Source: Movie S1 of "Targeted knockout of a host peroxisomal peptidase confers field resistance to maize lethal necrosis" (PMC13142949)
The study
The authors map a chromosome 6 region that affects how maize responds to maize lethal necrosis, a disease caused by two viruses infecting together. They edit candidate genes in the region and test the plants. One candidate encodes a peptidase whose last three amino acids, SKI, resemble the standard peroxisome targeting signal, SKL.

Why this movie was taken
It belongs to the work on where the peptidase sits in the cell. Leaf tissue of maize inbred PH1V69 was transformed with Agrobacterium and imaged live about 4 days later by confocal microscopy (63x objective). The vectors carry GFP fused to the N-terminus of the peptidase, and a red fluorescent protein (RFP) ending in SKI or SKL as the peroxisome marker. Green is presumably GFP-peptidase and magenta RFP, with overlap white; the movie's colours are not explained, and which SKI/SKL combination is shown is not stated. Single merged panel, one frame about every 5 s for about 5 min; printed clock 0:00 to 4:56 (min:s). Scale bar 5 µm.

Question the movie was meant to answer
Where is the tagged peptidase relative to the RFP marker, and how do the two signals behave over time?

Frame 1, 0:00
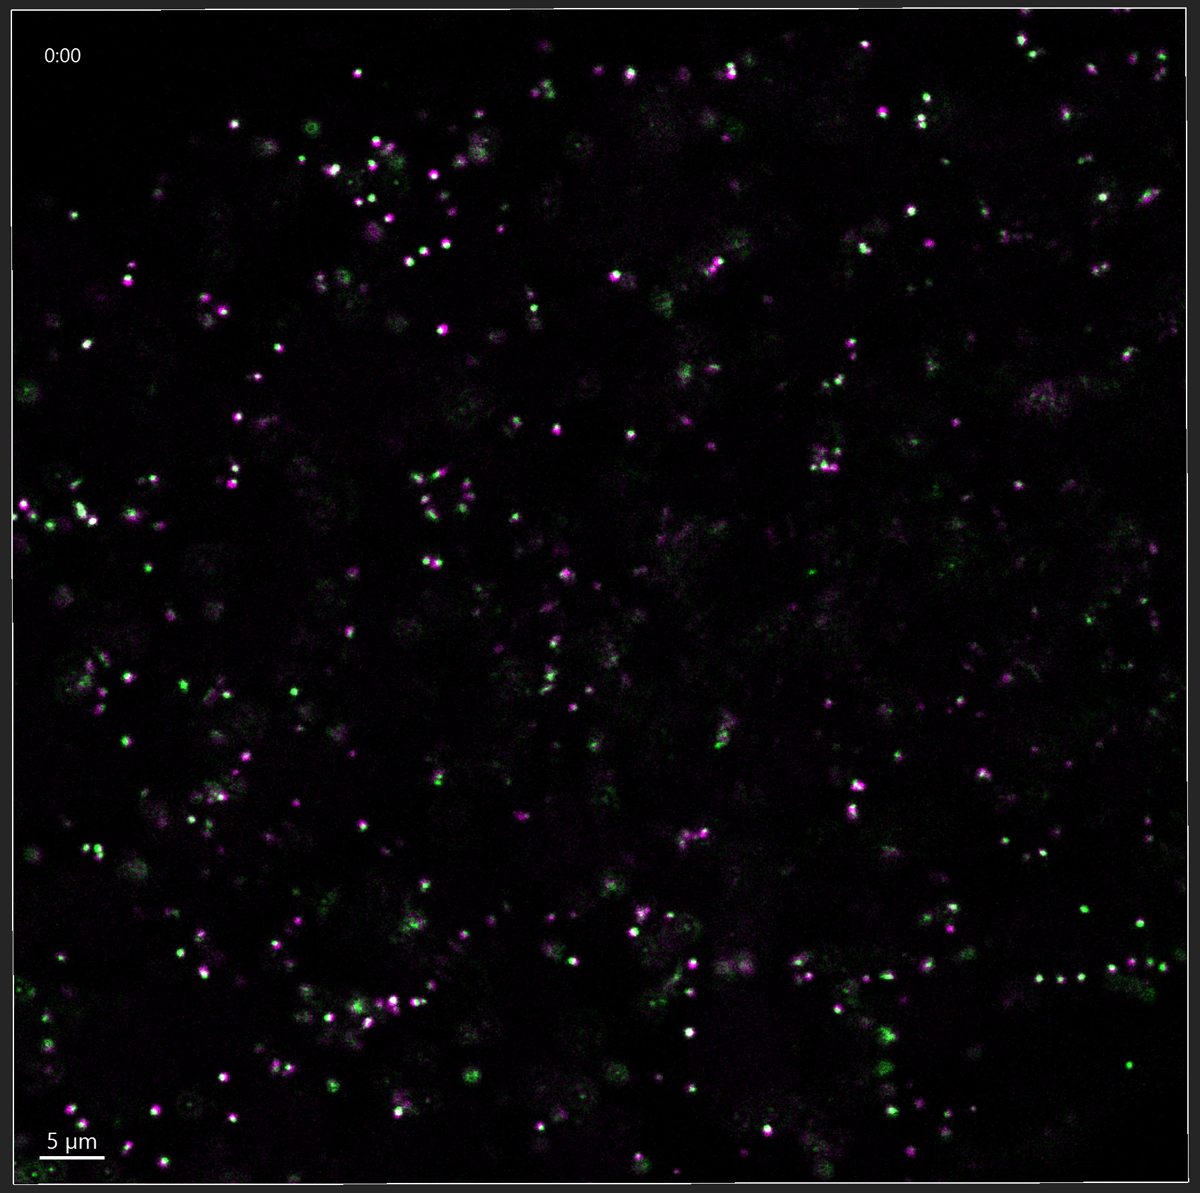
These are living maize leaf cells, made to produce GFP-peptidase together with an RFP peroxisome marker. Peroxisomes are small, single-membrane organelles that carry out oxidative metabolism. From other work, their matrix proteins are made in the cytosol, and the receptor PEX5 recognises a C-terminal tripeptide such as SKL and delivers the folded protein across the membrane. Because GFP sits on the N-terminus, the peptidase's own SKI stays exposed, so the experiment asks whether SKI works as an import signal. In plants, peroxisomes usually travel along actin, driven by myosin, so two signals in one organelle should also move together.

At the start, both proteins are already concentrated in hundreds of puncta, mostly under 1 µm across, with little diffuse cytosolic signal, as expected if import has largely gone to completion. About 80% of the puncta in each channel have a partner within 0.4 µm in the other, against about 1% by chance, supporting a peroxisomal peptidase; among the brightest puncta it is nearly all. Some are dominated by GFP or by RFP. In many the two signals sit slightly side by side, typically by 0.16 µm but in no common direction, so a uniform channel misalignment is unlikely. Touching organelles, uneven cargo or movement between channel exposures could cause it. Some puncta line up in rows, probably within thin cytoplasm squeezed beside the vacuole; cell borders are unlabelled. Whether paired signals travel together cannot yet be judged.

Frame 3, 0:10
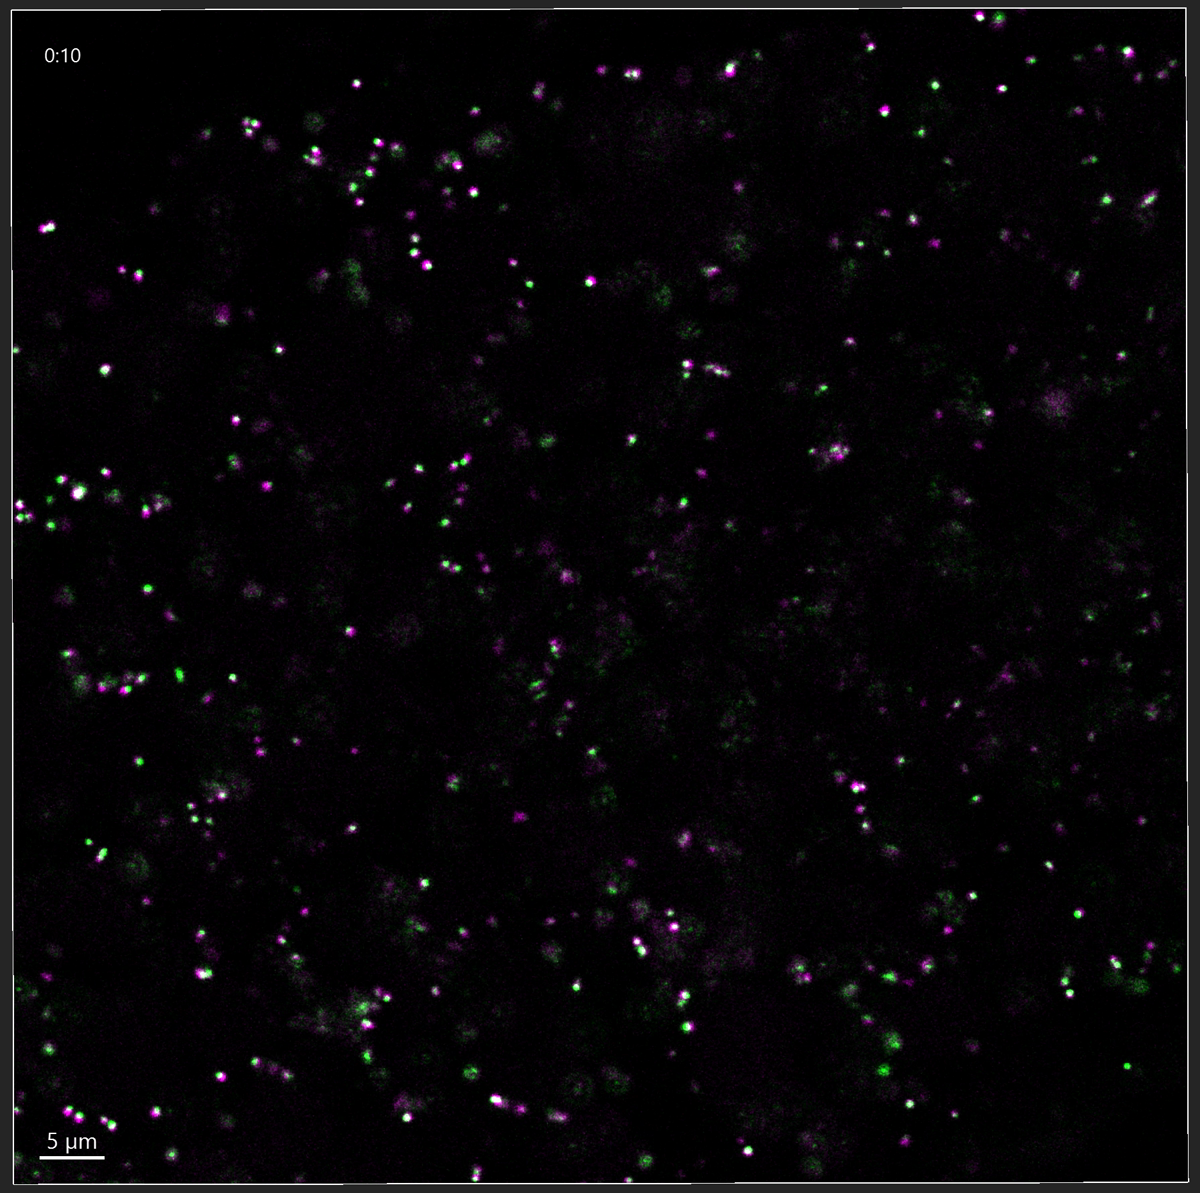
The peroxisomes move independently of one another, and GFP-peptidase travels with the RFP marker on those that can be followed. Near the tissue's dark upper-left edge, one double-labelled organelle covers about 2.5 µm in 10 s (roughly 0.25 µm/s) in two similar steps, keeping both signals. Farther in, a close pair shifts about 1.5 µm together, while double-labelled neighbours barely move. This mixture argues against drift of the whole leaf and probably reflects individual organelles engaging myosin and actin, though no cytoskeleton is labelled. Faster runs could be missed at 5 s intervals.

A loose ring of peroxisomes, perhaps gathered around an unlabelled organelle, opens into a scattered string. Puncta elsewhere appear or vanish, most simply by crossing the focal plane.

Joint travel strengthens the case for a shared compartment. Some nearly stationary puncta keep a side-by-side offset, so motion between exposures cannot explain it all; touching organelles or uneven cargo could. A GFP-dominated punctum also stays put without gaining visible RFP, leaving its identity open.

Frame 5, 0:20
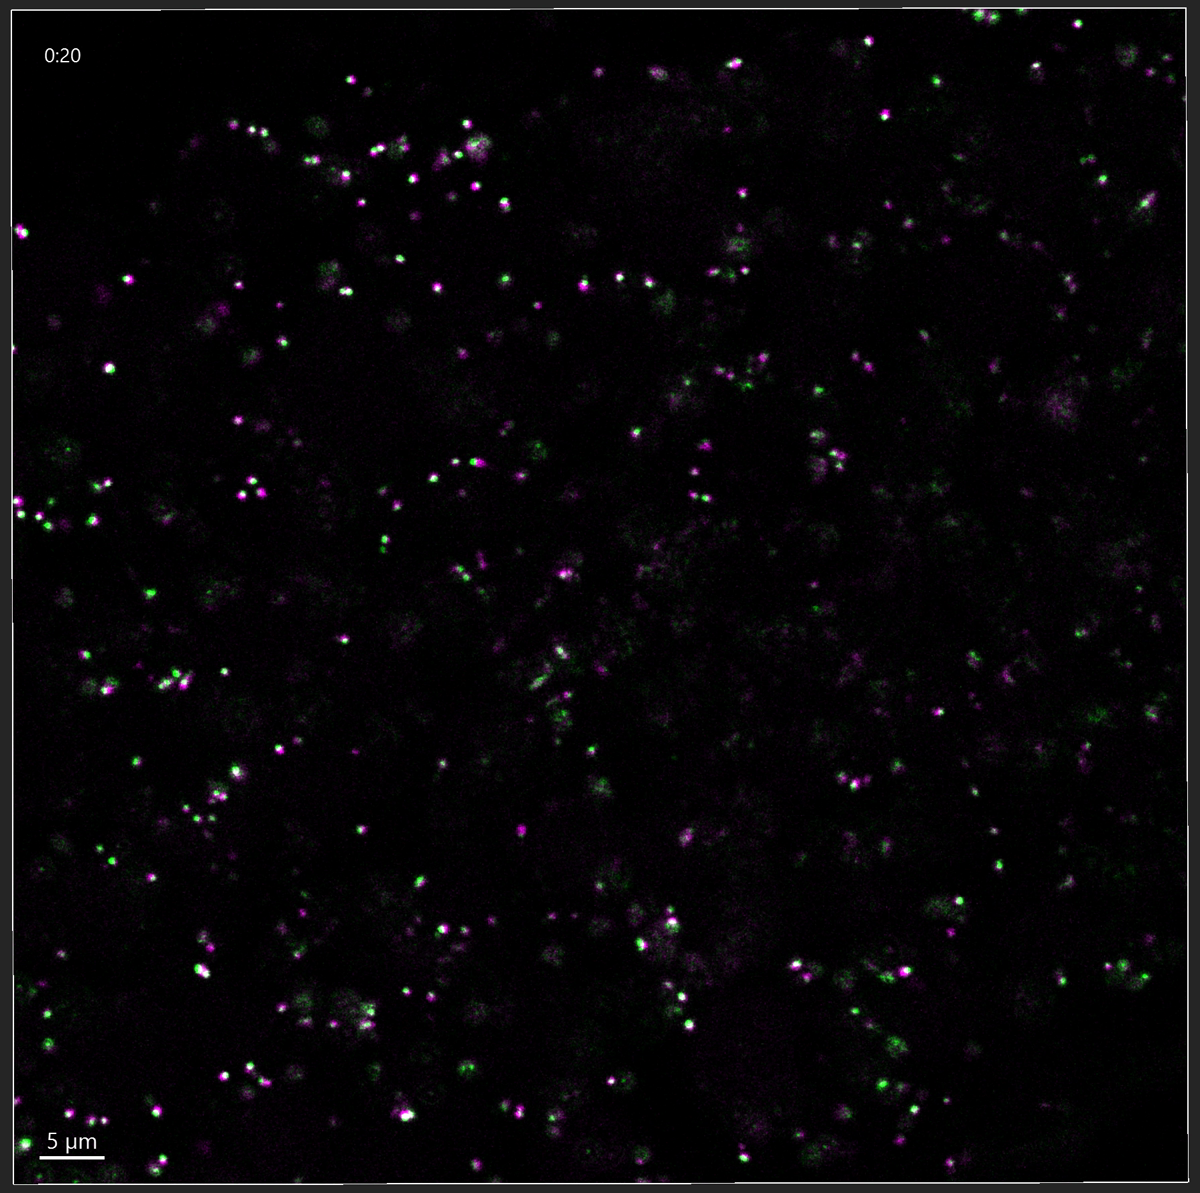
Peroxisome transport is stop-and-go, and pairs and small groups loosen and re-form within seconds while individual organelles keep both GFP-peptidase and the RFP marker. The organelle followed in the last note moves only about 0.4 µm more by 0:15 and then stays put. Closer to the upper-left tissue edge, two touching double-labelled puncta travel about 2 µm together in the same 10 s. They stand apart at 0:15, each with both signals, then close up again by 0:20. Two lobes were already visible at 0:05, so these are probably two organelles travelling in company; no fission is shown. One neighbour stopping while others run fits local engagement with actin and myosin.

Deeper in the tissue, a chain of three spreads apart and a loose trio gathers elsewhere, though identities are uncertain across 5 s gaps. A nearby double-labelled punctum barely moves.

GFP lies on different sides of RFP in neighbouring puncta, and the organelle that has stopped swaps the order of its two signals between 0:15 and 0:20. No uniform channel shift does that; wobble or rotation of the organelle, or adjacent bodies, might. The stationary GFP-dominated punctum remains so, arguing against rapid marker acquisition.

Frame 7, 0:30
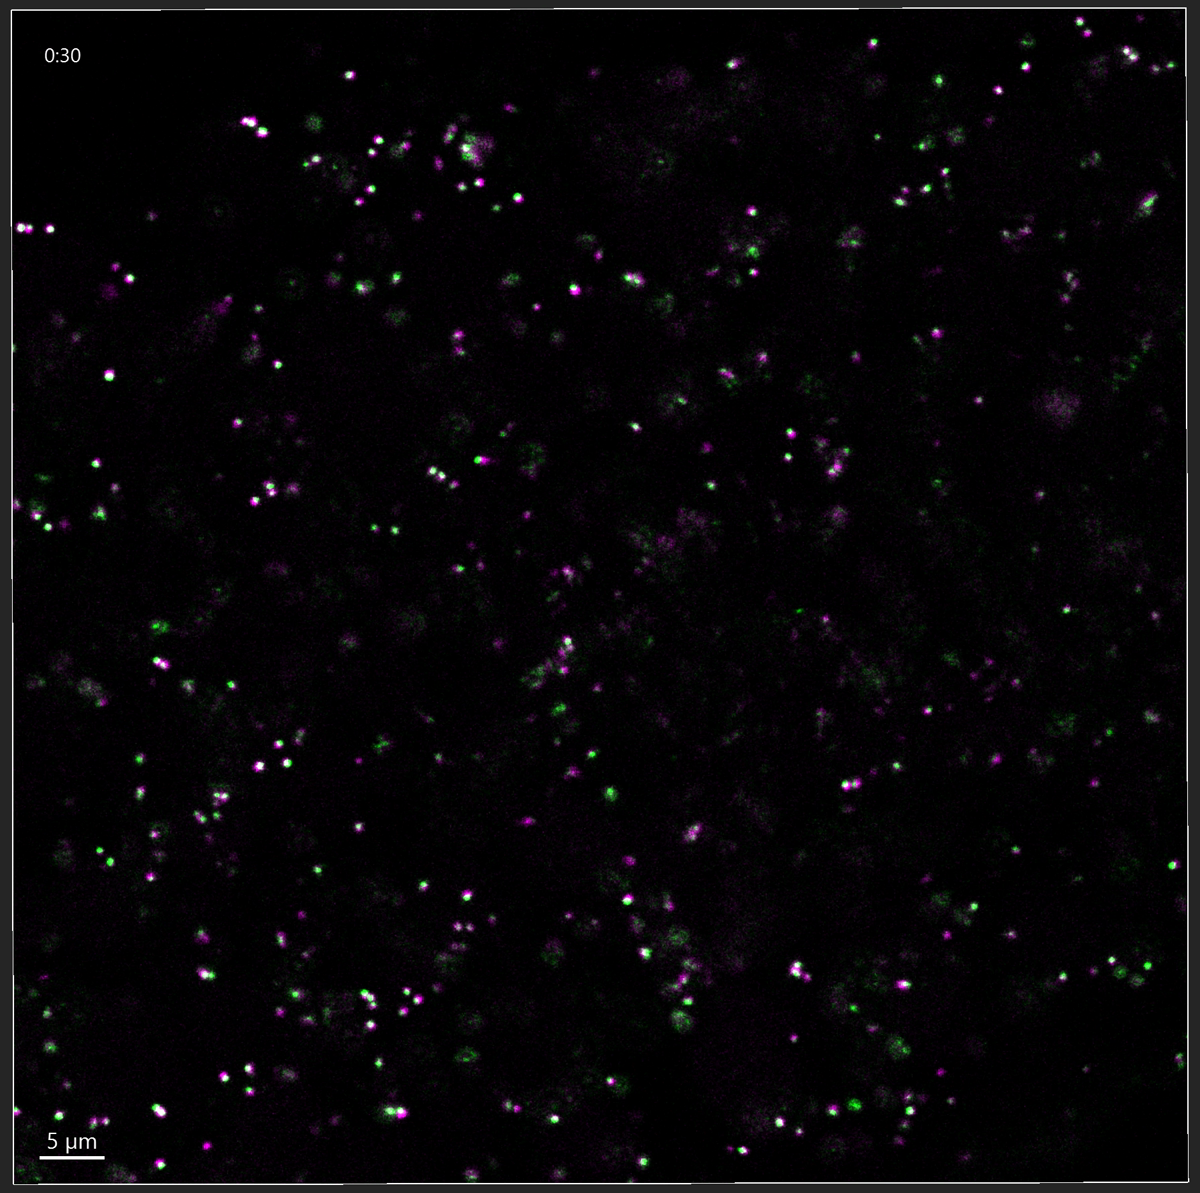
Peroxisomes keep separating and regrouping, and some reverse direction, while GFP-peptidase and the RFP marker mostly stay together. Beside one nearly stationary body in the left half of the tissue, two double-labelled organelles move apart by 0:25 and lie nearly touching at 0:30. If their identities hold across the gaps, at least one reversed. That would fit short engagements with actin and myosin, or jostling by moving cytoplasm, better than steady one-way streaming. Just below, two GFP-rich puncta spread from about 0.7 to 1.5 µm apart, probably ending a transient contact; fission cannot be excluded.

The stationary body keeps GFP and RFP on the same respective sides throughout, while the nearby pair overlaps well. Motion between exposures or a uniform channel shift therefore explains it poorly; two touching peroxisomes with different cargo amounts are more likely.

Another double-labelled organelle stays sharp until 0:25, then only a faint blur remains there, consistent with leaving focus rather than losing its proteins.

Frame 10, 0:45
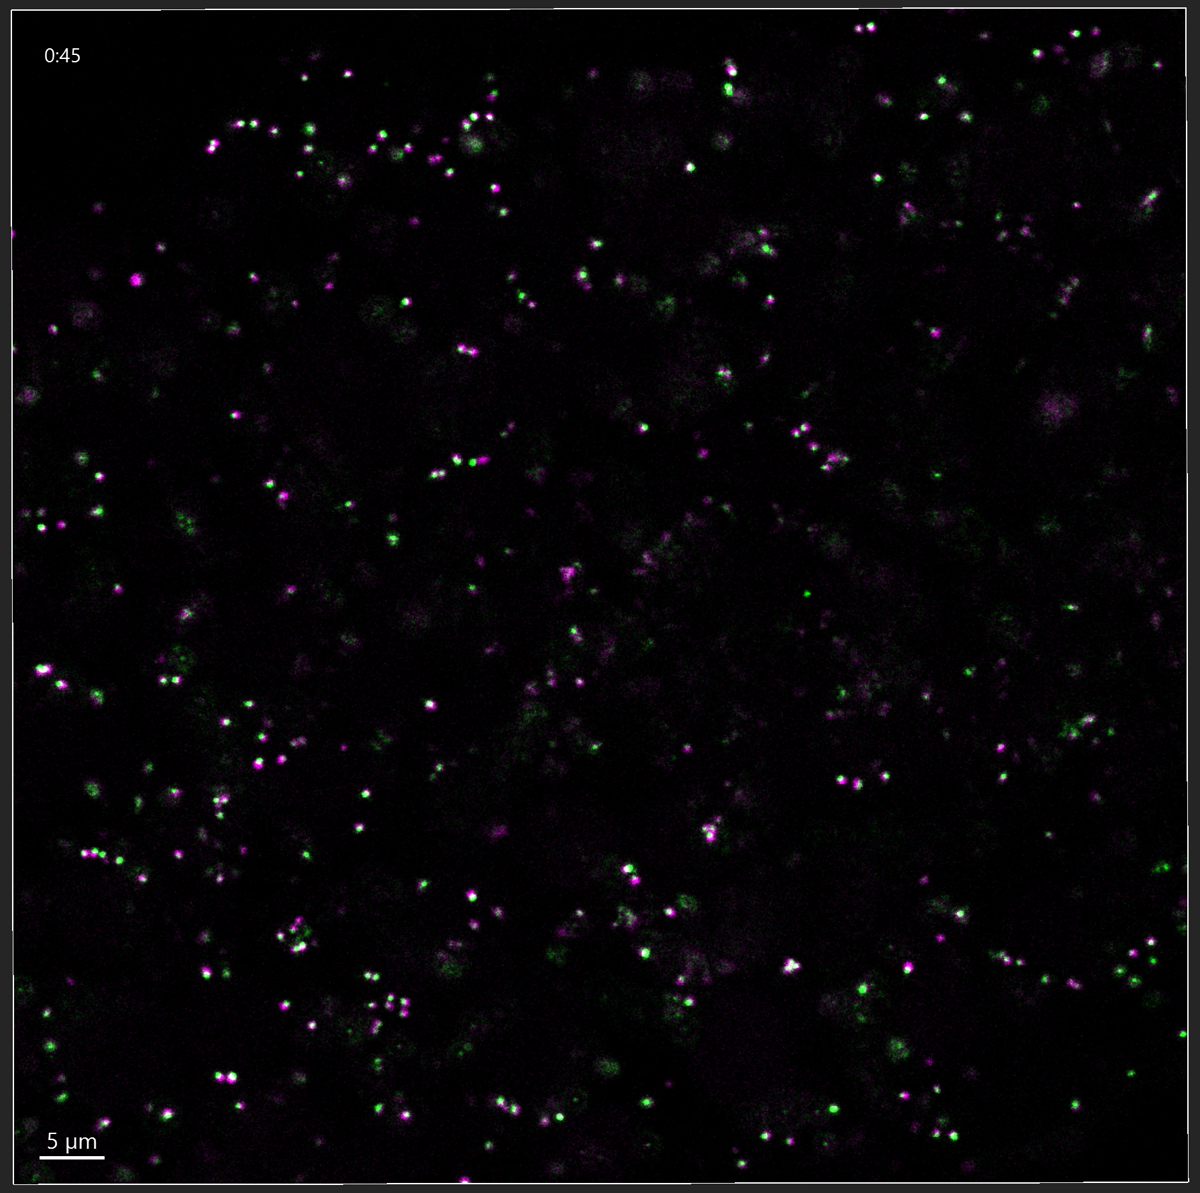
Contacts between peroxisomes prove short-lived and reversible. The GFP-rich pair that had spread to about 1.5 µm closes into one unresolved body by 0:35 and stays compact to 0:45. That favours repeated contact over the fission I left open earlier, although one partner could have left focus.

The offset body beside it barely moves, but by 0:45 its GFP-rich and RFP-rich parts are visibly farther apart, about 0.8 µm. This strengthens the reading of two touching peroxisomes with unequal cargo.

Along the upper-left tissue edge, a tight double-labelled group opens into a row roughly 5 µm long, probably strung along a cytoplasmic strand or actin track.

Nearby, an RFP-dominated punctum sharpens from a blur, most simply by entering focus, beside a double-labelled one no longer distinguishable at 0:45. It shows little GFP, so GFP-peptidase and marker are not loaded equally into every organelle. No diffuse cytosolic signal builds up.

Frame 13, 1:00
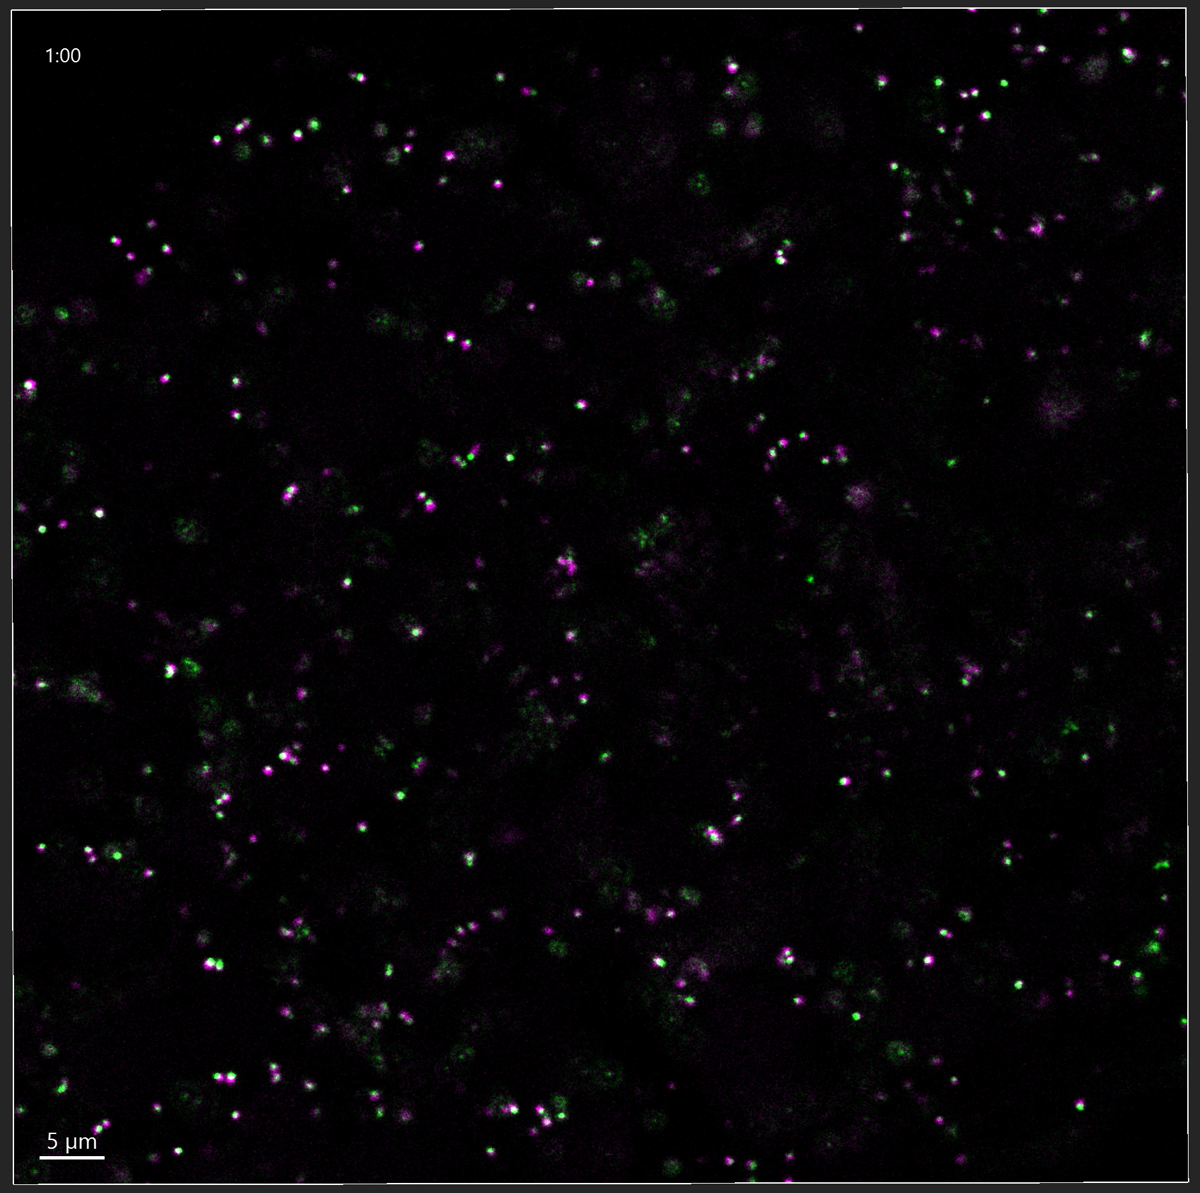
Peroxisome transport here is stop-and-go. In the lower-left tissue, one of two neighbouring double-labelled organelles shifts about 2.7 µm by 0:50, an average of at least 0.5 µm/s and faster than the run I measured earlier, then holds its new position to 1:00. Its partner stays almost fixed throughout. A second double-labelled organelle nearby does the reverse, lingering for 10 s and then moving nearly 3 µm in the last interval. If identities hold across the gaps, brief myosin-driven runs between pauses or tethering are likelier than bulk flow, which should carry close neighbours together.

Farther up, two double-labelled peroxisomes about 1.4 µm apart close to near contact by 0:55 and remain there at 1:00, without evidence of fusion.

GFP-peptidase stays with the marker on both fast-moving organelles, again favouring shared cargo. Other bodies blur in place as they leave focus, and GFP- or RFP-dominated puncta persist, so loading still looks uneven.

